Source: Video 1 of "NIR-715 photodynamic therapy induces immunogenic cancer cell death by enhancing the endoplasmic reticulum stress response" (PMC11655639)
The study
The authors synthesised NIR-715, a near-infrared fluorescent compound designed as a photosensitiser for photodynamic therapy, and test what it does in cultured cancer cells and mouse tumours, with and without exposure to visible light.

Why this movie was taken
It is part of the basic description of the probe in cells. Living KYSE150 cells (human oesophageal cancer line) are filmed after NIR-715 is added to the dish. Red is the fluorescence of NIR-715 itself, which in solution is weak in water and stronger in low-polarity solvents; there is no other marker. Single panel. The methods describe a fluorescence microscope and doses of 0.5, 1 and 2 µM; the dose in this movie is not stated, and no separate therapeutic light exposure is mentioned for it. The printed clock (h:min:s) reads 0:49:59 in the first usable frame and 23:59:59 in the last; frames are probably about 10 min apart (inferred from the frame count). Scale bar 100 µm.

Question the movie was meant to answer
How does the NIR-715 signal in and around the cells behave over 24 h after the probe is added, and where is it found?

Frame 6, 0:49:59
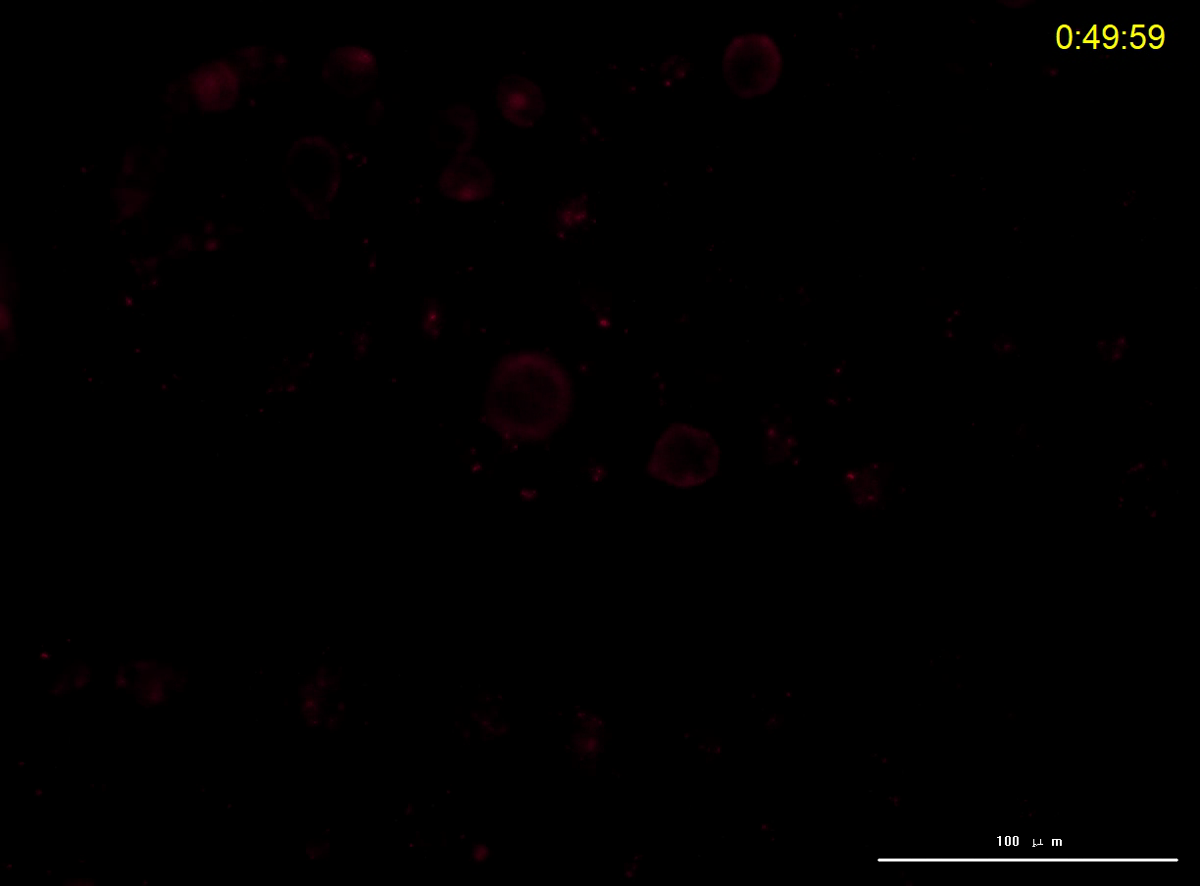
KYSE150 cells are oesophageal carcinoma cells that normally attach and spread flat, and here they are meeting NIR-715, a small photosensitiser. The dye is weak in water and brighter in low-polarity surroundings, so its signal reports both how much has entered and how greasy its new environment is: membranes, lipid droplets or hydrophobic protein pockets. A lipophilic dye can partition across the plasma membrane or be carried in by endocytosis. The film asks how fast cells load, where the dye settles and whether they keep it. Location matters because the reactive oxygen made by an illuminated photosensitiser acts close to where it forms.

No cell rises above the display floor in the first 20 minutes; a few rounded cells and dots emerge at 30 minutes. At 50 minutes, uptake is still slight. About ten rounded cells, roughly 20–28 µm across, carry most of the dye, several as a peripheral band around a dimmer centre, which suggests cytoplasmic or surface membranes with a nucleus that takes up little. Elsewhere the dye sits in clustered puncta, probably endosomes, lysosomes or lipid droplets of flat cells whose outlines are unlabelled; scattered isolated dots could be dye aggregates or debris. The rounded cells may be dividing, loosely attached or damaged with leakier membranes; this frame cannot say which.

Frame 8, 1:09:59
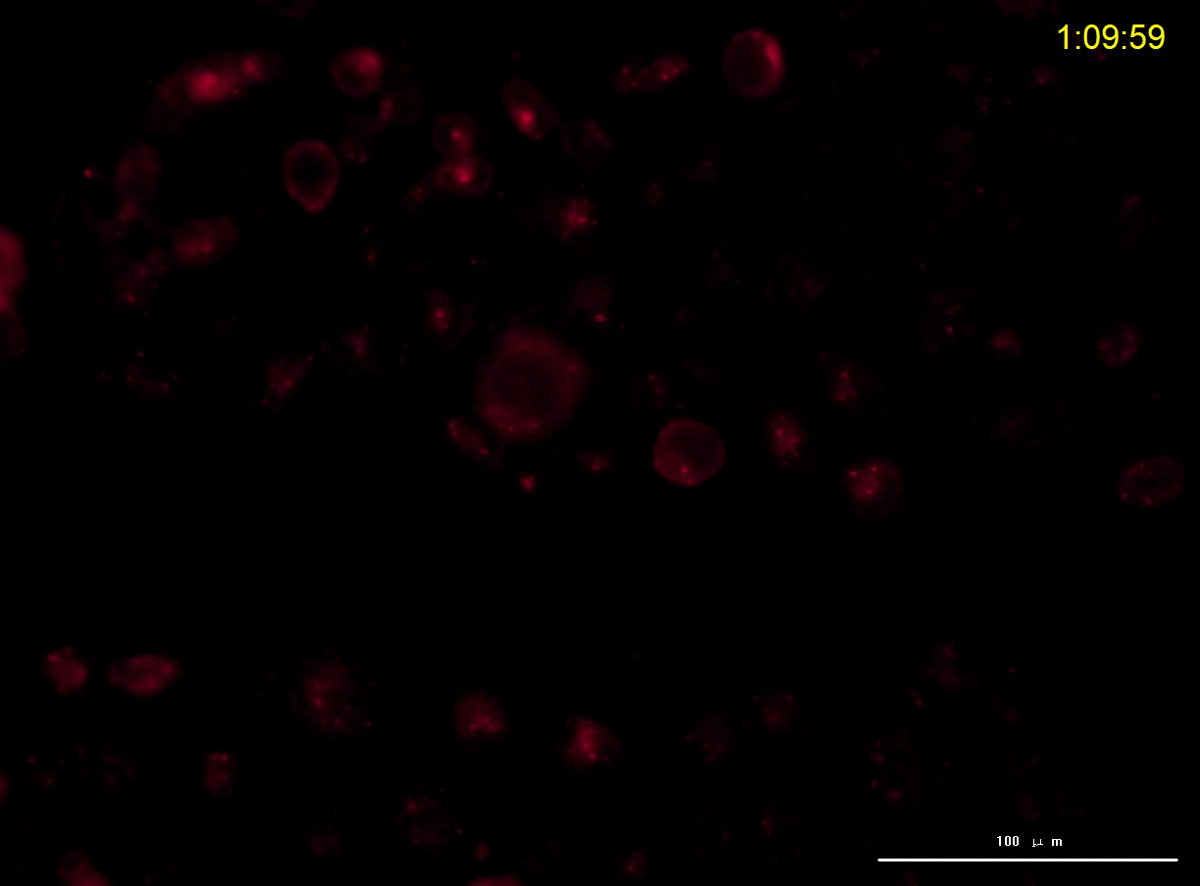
The KYSE150 cells are loading NIR-715 steadily, and uptake is spreading to most of the visible population. At equal brightening, signal rises at both 10-minute steps, and flat cells that were only scattered puncta now show a hazy cell body around those dots. The dye is therefore reaching a broad membrane network, perhaps ER or mitochondria, as well as discrete vesicles or lipid droplets. The medium stays dark, as expected for a dye that is weak in water.

Several cells, including the touching pair, concentrate dye in one compact spot within a fainter ring, possibly beside the nucleus where Golgi, recycling endosomes and lysosomes gather. Ring-like cells keep a dim centre, so nuclear entry still looks low.

The largest cell broadens from about 28 to 36 µm and shows thin basal processes, so it is attached and may be spreading or swelling, though brighter dye also reveals thin margins. Loading of its flat neighbours makes damage unnecessary to explain uptake; thick rounded cells also look brighter in widefield.

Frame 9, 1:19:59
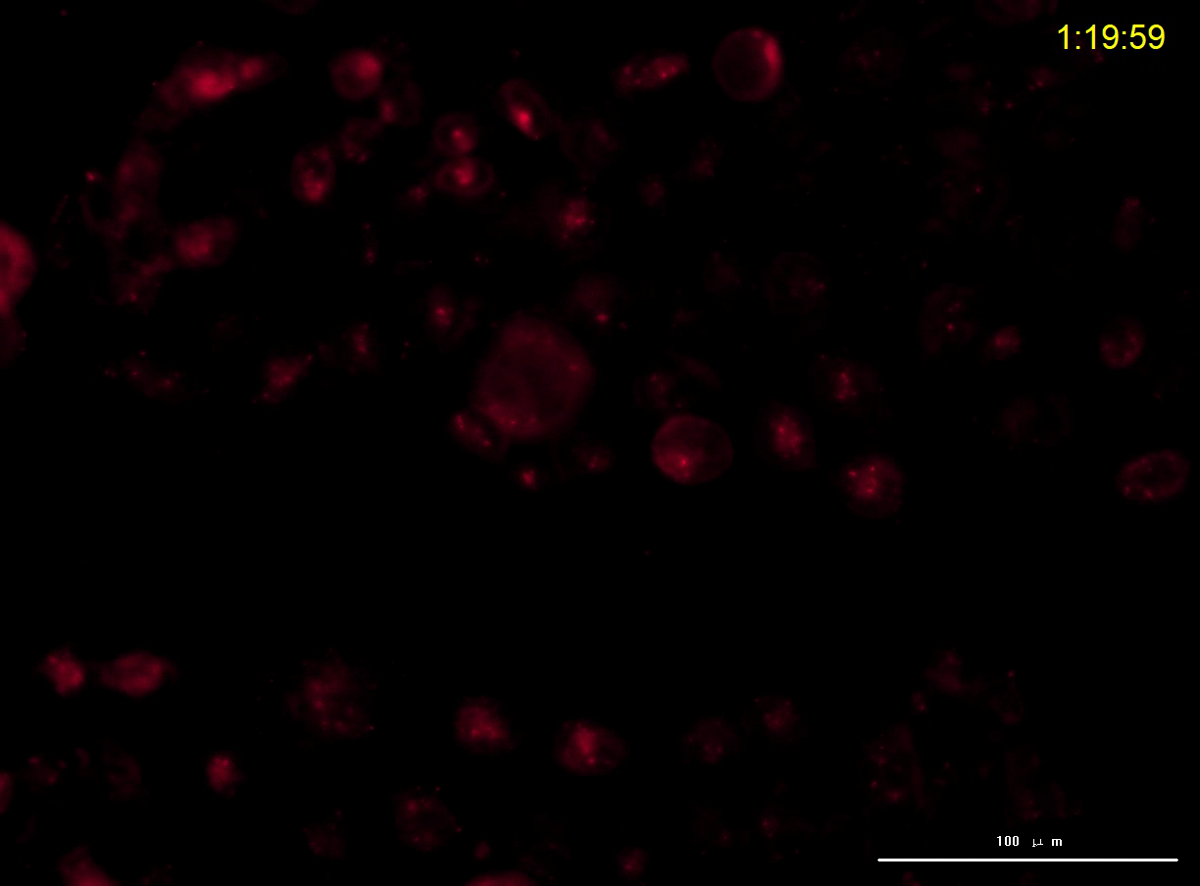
The KYSE150 cells keep taking up NIR-715, but the clearer change is where the dye sits inside individual cells. Near the loose cluster, a cell that was a smooth ring around a broad dark centre, about 18 × 23 µm, stays in place but now measures about 14 × 19 µm, with dye massed at one end and a much smaller dark area. Its membranes may have gathered beside the nucleus, or a swollen, fluid-filled compartment may have collapsed. A cell rolling or shifting in focus could look similar, so one step does not establish shrinkage or death.

The rounded cell beside the largest one also shows a more distinct juxtanuclear spot, supporting concentration in a perinuclear organelle cluster. It has widened too, from about 22 µm at 0:50 to 27 µm. Flat neighbours gain only slightly in haze and keep their puncta. The largest cell reaches roughly 38–41 µm with even, diffuse dye. Two rounded, early-loading cells enlarging together is not general shrinkage; it could be spreading or early swelling, and brighter margins add some of the apparent width.

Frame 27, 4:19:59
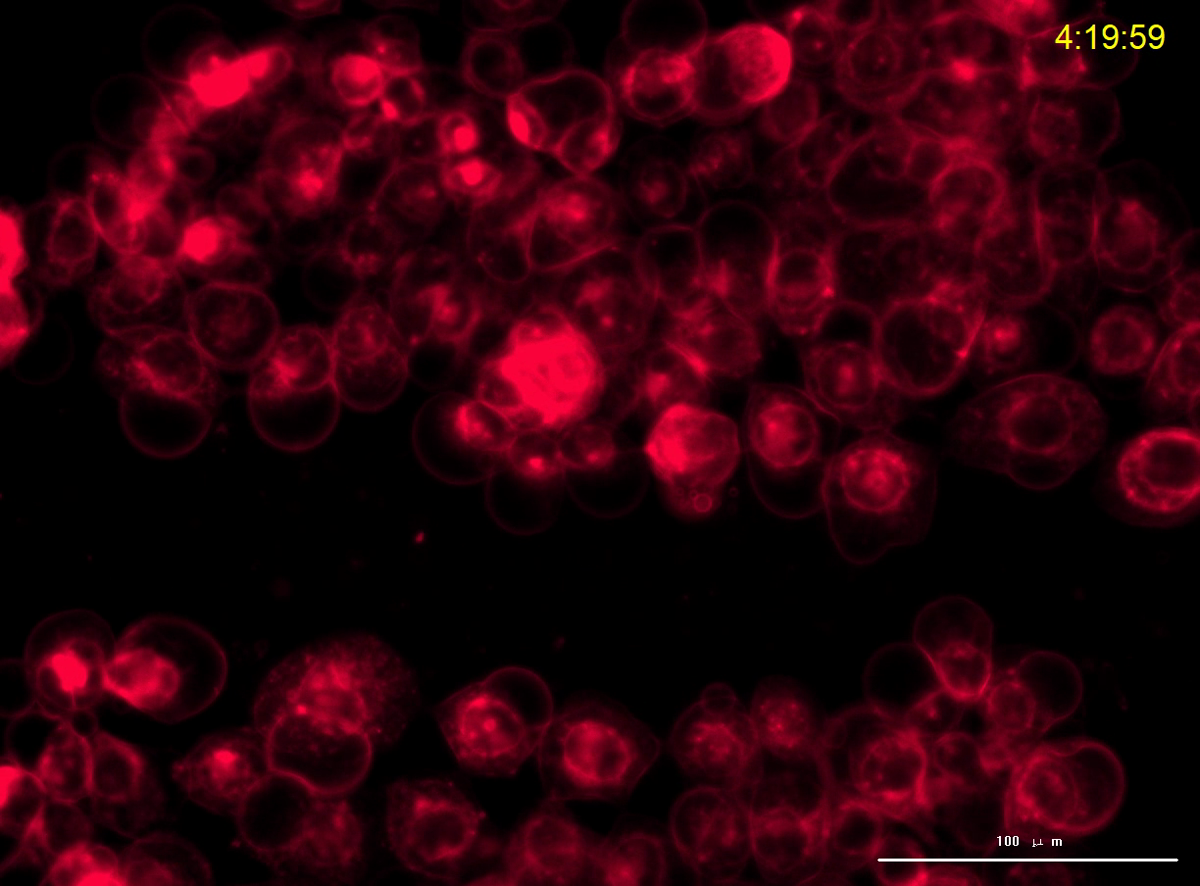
The KYSE150 cells have gone from loading NIR-715 to ballooning. It begins in a few early-loading cells: a dome lifts off one by 1:30, and by 1:40 rims rise from one of the touching pair beside the gap and from the cell whose ring condensed at 1:20. The change spread through the population from roughly 2:00 to 3:20. Thin-walled, almost empty blisters about 25–35 µm wide now protrude from many cells. The plasma membrane has probably detached from the actin cortex and been pushed out by fluid as volume control failed, the sequence described for oncosis (PMC3513597). Most blisters persist rather than retract within minutes as healthy blebs do, suggesting lytic injury, such as oncosis or pyroptosis, although no death marker confirms it. Repeated imaging light may be activating the photosensitiser; toxicity without light remains possible.

NIR-715 keeps accumulating at a nearly even rate, outlining blister membranes, cytoplasmic networks perhaps including ER, and rings around dim nuclei. The largest cell stops widening at about 40 µm, develops folded internal membranes, then becomes an intensely labelled core as its margin draws in slightly. Its earlier broadening now looks more like swelling.

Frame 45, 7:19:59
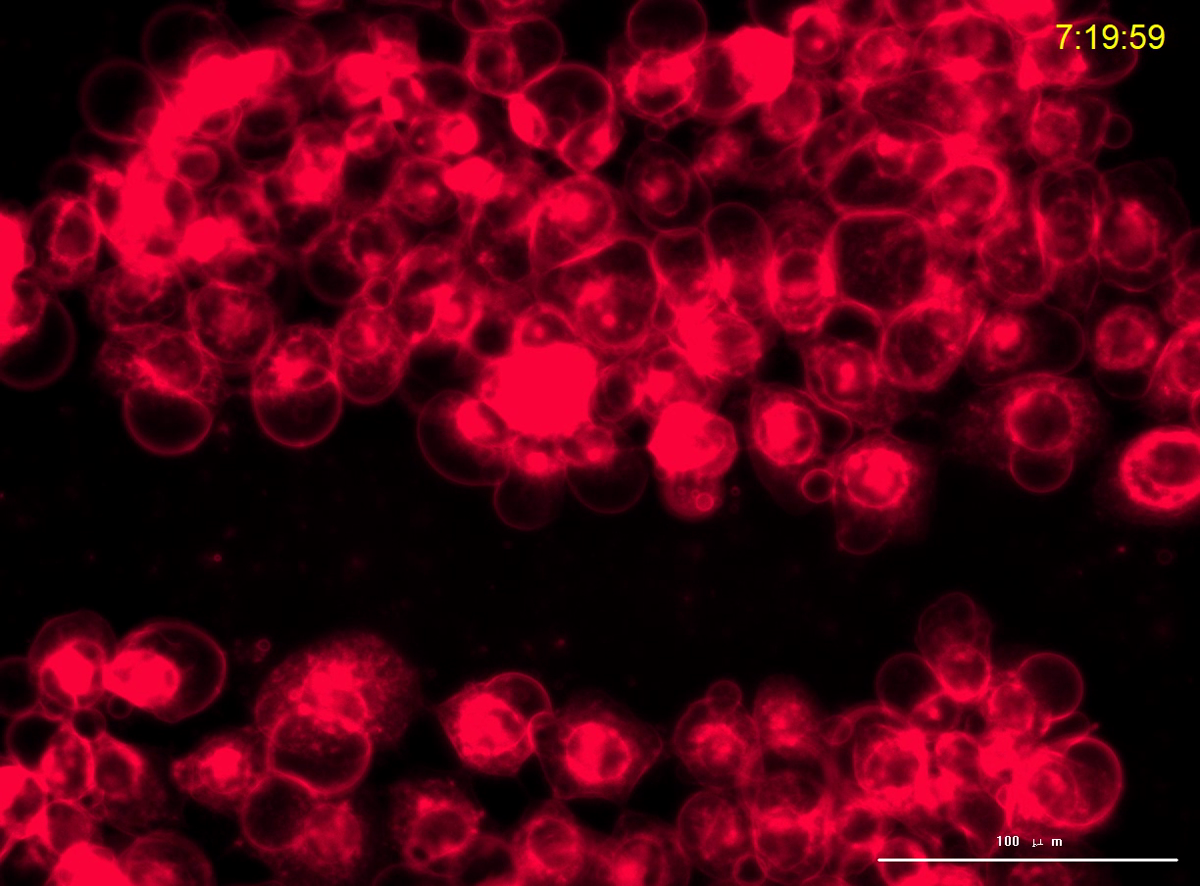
The KYSE150 cells have largely stopped changing shape while still gaining NIR-715. Most blisters keep nearly the same outline and width, about 30 µm, for three hours, and no cells visibly crawl into the cell-free gap or divide. This standstill strengthens the case for irreversible injury, probably with ATP and cortical contractility lost, though only a viability marker could confirm death.

The steady signal rise therefore need not be active uptake: NIR-715 can partition passively into the membranes of dying cells, and newly exposed hydrophobic sites may add brightness. Blister rims and perinuclear membranes brighten, while blister interiors stay dim, consistent with watery contents. Several nuclei remain dimmer than their surroundings; the largest cell's core is now saturated, so its continued loading cannot be judged.

Some remodelling persists. In the crowded sheet, blisters press together along straight walls. At its edge, one cell's broad skirt narrows from about 36 to 18 µm, and a separate vesicle of roughly 11 µm appears beside it late, suggesting membrane retraction or resealing.

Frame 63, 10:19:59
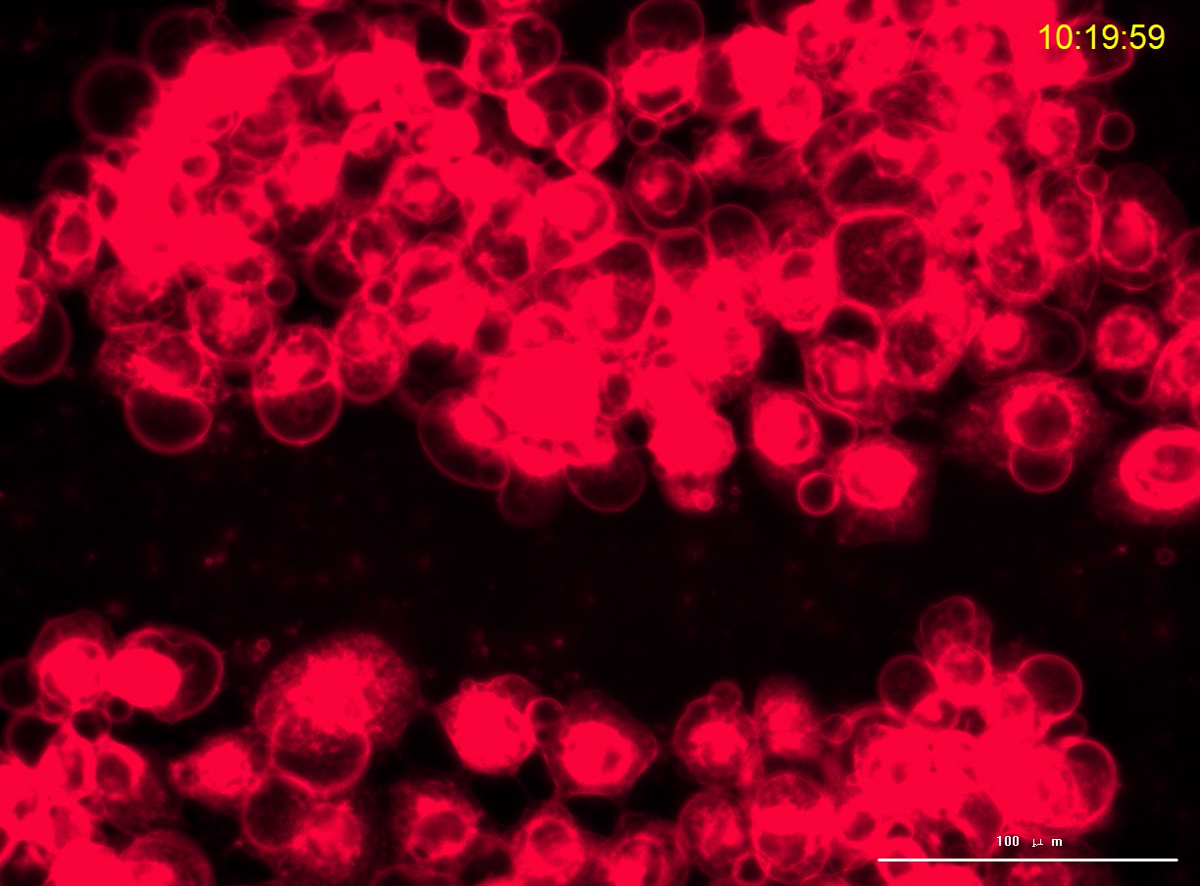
The injured KYSE150 cells keep gaining NIR-715 without recovering. Over these three hours the signal climbs gradually, and saturation spreads from a few condensed cells (about 12% of the labelled area) across much of the crowded sheet (about 29%), while the cell-free gap picks up only a trace of haze. This fits continuing passive partition into lipid and exposed hydrophobic material. Brightening could also reflect a changing dye environment, so it does not measure uptake alone.

Most blisters keep their rims, showing that an outline still holds, though not whether it leaks, but the balloon phase is slowly running down. Several shrink slightly, and the faint blister beneath one intensely labelled cell at the sheet's edge loses its outline and leaves only haze, probably by rupture or collapse. Meanwhile small rimmed vesicles, about 10–14 µm wide, appear or become clearer beside cells; the one next to that edge cell widens from about 11 to 14 µm, so it may be a resealed sac that is still taking in fluid.

One flat cell keeps a darker nucleus inside a bright perinuclear ring. Other cells' centres are now saturated, so dye entering the nucleus cannot be separated from glare above and below it.

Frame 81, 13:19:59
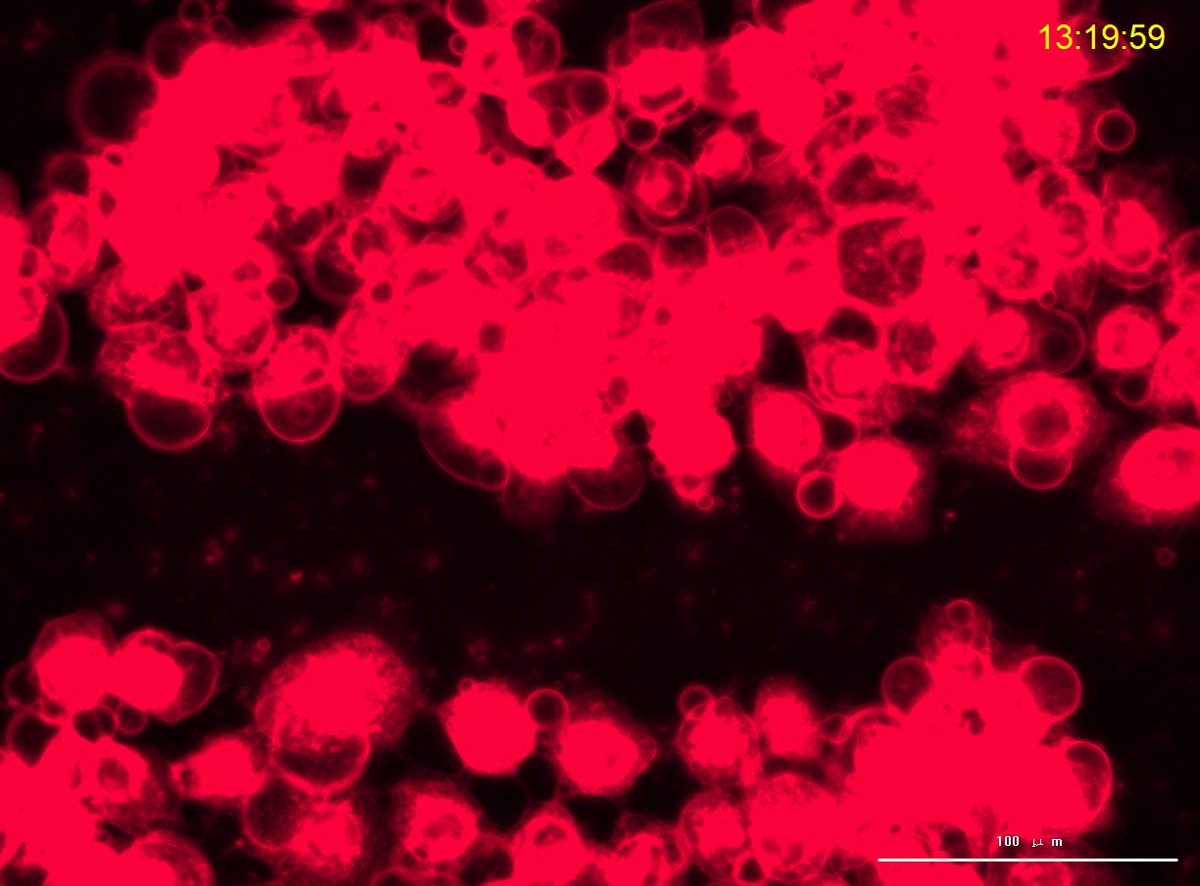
The KYSE150 cells keep the stalled, blistered architecture they had at 10 h while NIR-715 signal rises further. No cell re-spreads, divides or moves into the gap, and the gain is gradual, as expected for dye filling lipid and exposed hydrophobic sites in injured cells. Saturation now merges much of the crowded sheet, so the loss of internal boundaries there does not show that cells fused or nuclei filled.

Membrane remodelling continues slowly. Many blisters keep continuous rims, although an intact outline says nothing about leakiness. The blister crowning the lower cluster shrinks and crumples, and small rimmed vesicles become clearer beside several cells, probably through fluid loss and resealing. Some blister interiors gain haze, from leaked membrane or protein-bound dye, or from out-of-focus glow.

The flat cell still shows a darker nucleus within its brighter perinuclear ring. Faint puncta become more visible in the cell-free gap, perhaps dye aggregates or shed membrane. The gap itself also gains a faint haze, from dye in the medium or on the dish, or from cell glare.

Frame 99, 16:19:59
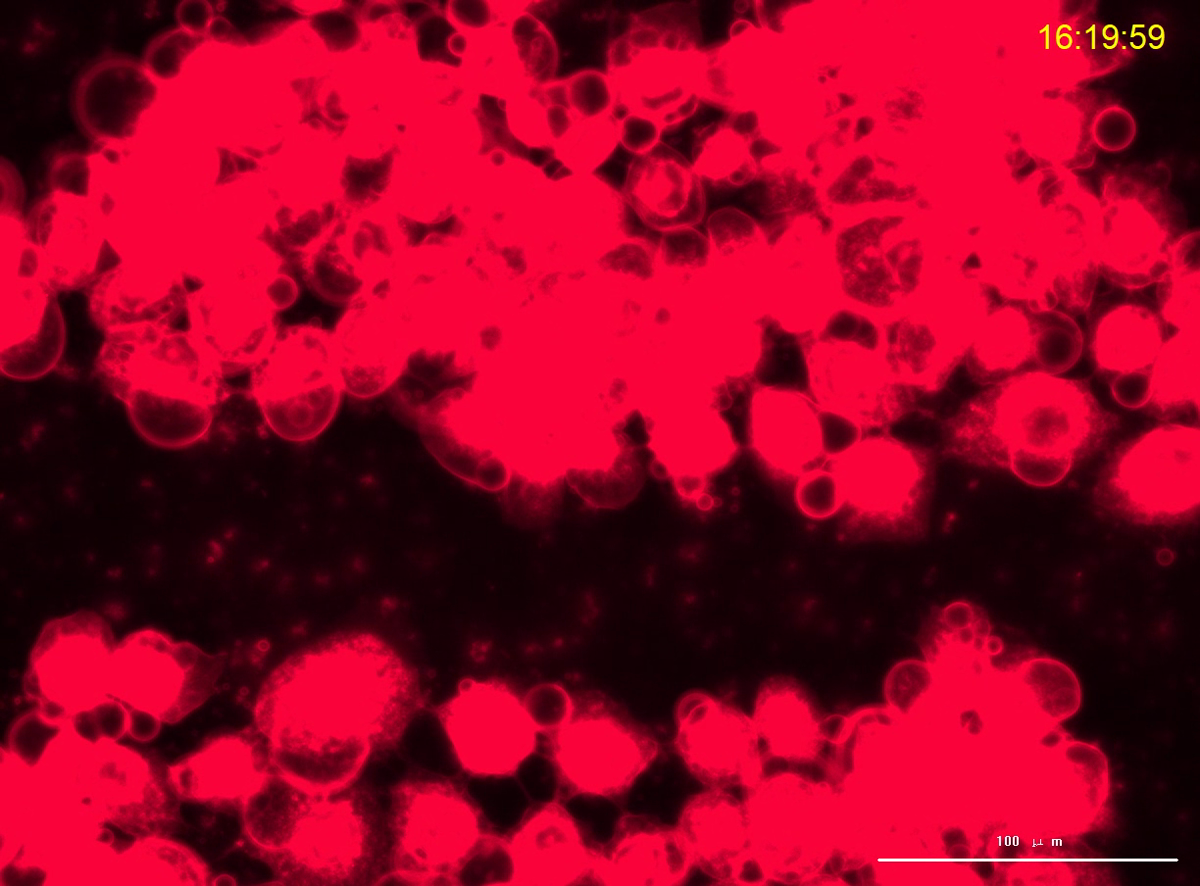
The injured KYSE150 cells are still losing their blisters one by one while NIR-715 signal creeps upward, with no sign of recovery. The paired cells beside the gap show this best: the blister on one had a rounded rim and now ends in a pointed, hazy skirt, probably because its membrane tore or folded as fluid drained out. Along the upper edge of the crowded sheet, another thin-walled blister fades to crumpled haze. Nearby, a round body about 13 µm wide that was already outlined inside a broad compartment becomes isolated as the space around it narrows and fills with signal, consistent with a membrane-bound sac outlasting the blister that held it. Many other blisters barely change, so collapse is not synchronous; each probably depends on how its own membrane weakens.

Dye continues to build up in cell bodies, and saturation hides more boundaries. The flat cell's dim nuclear area narrows but persists, through dye binding in the nucleus or more glare from surrounding membranes. Cells stay in place, and none re-spreads or divides.

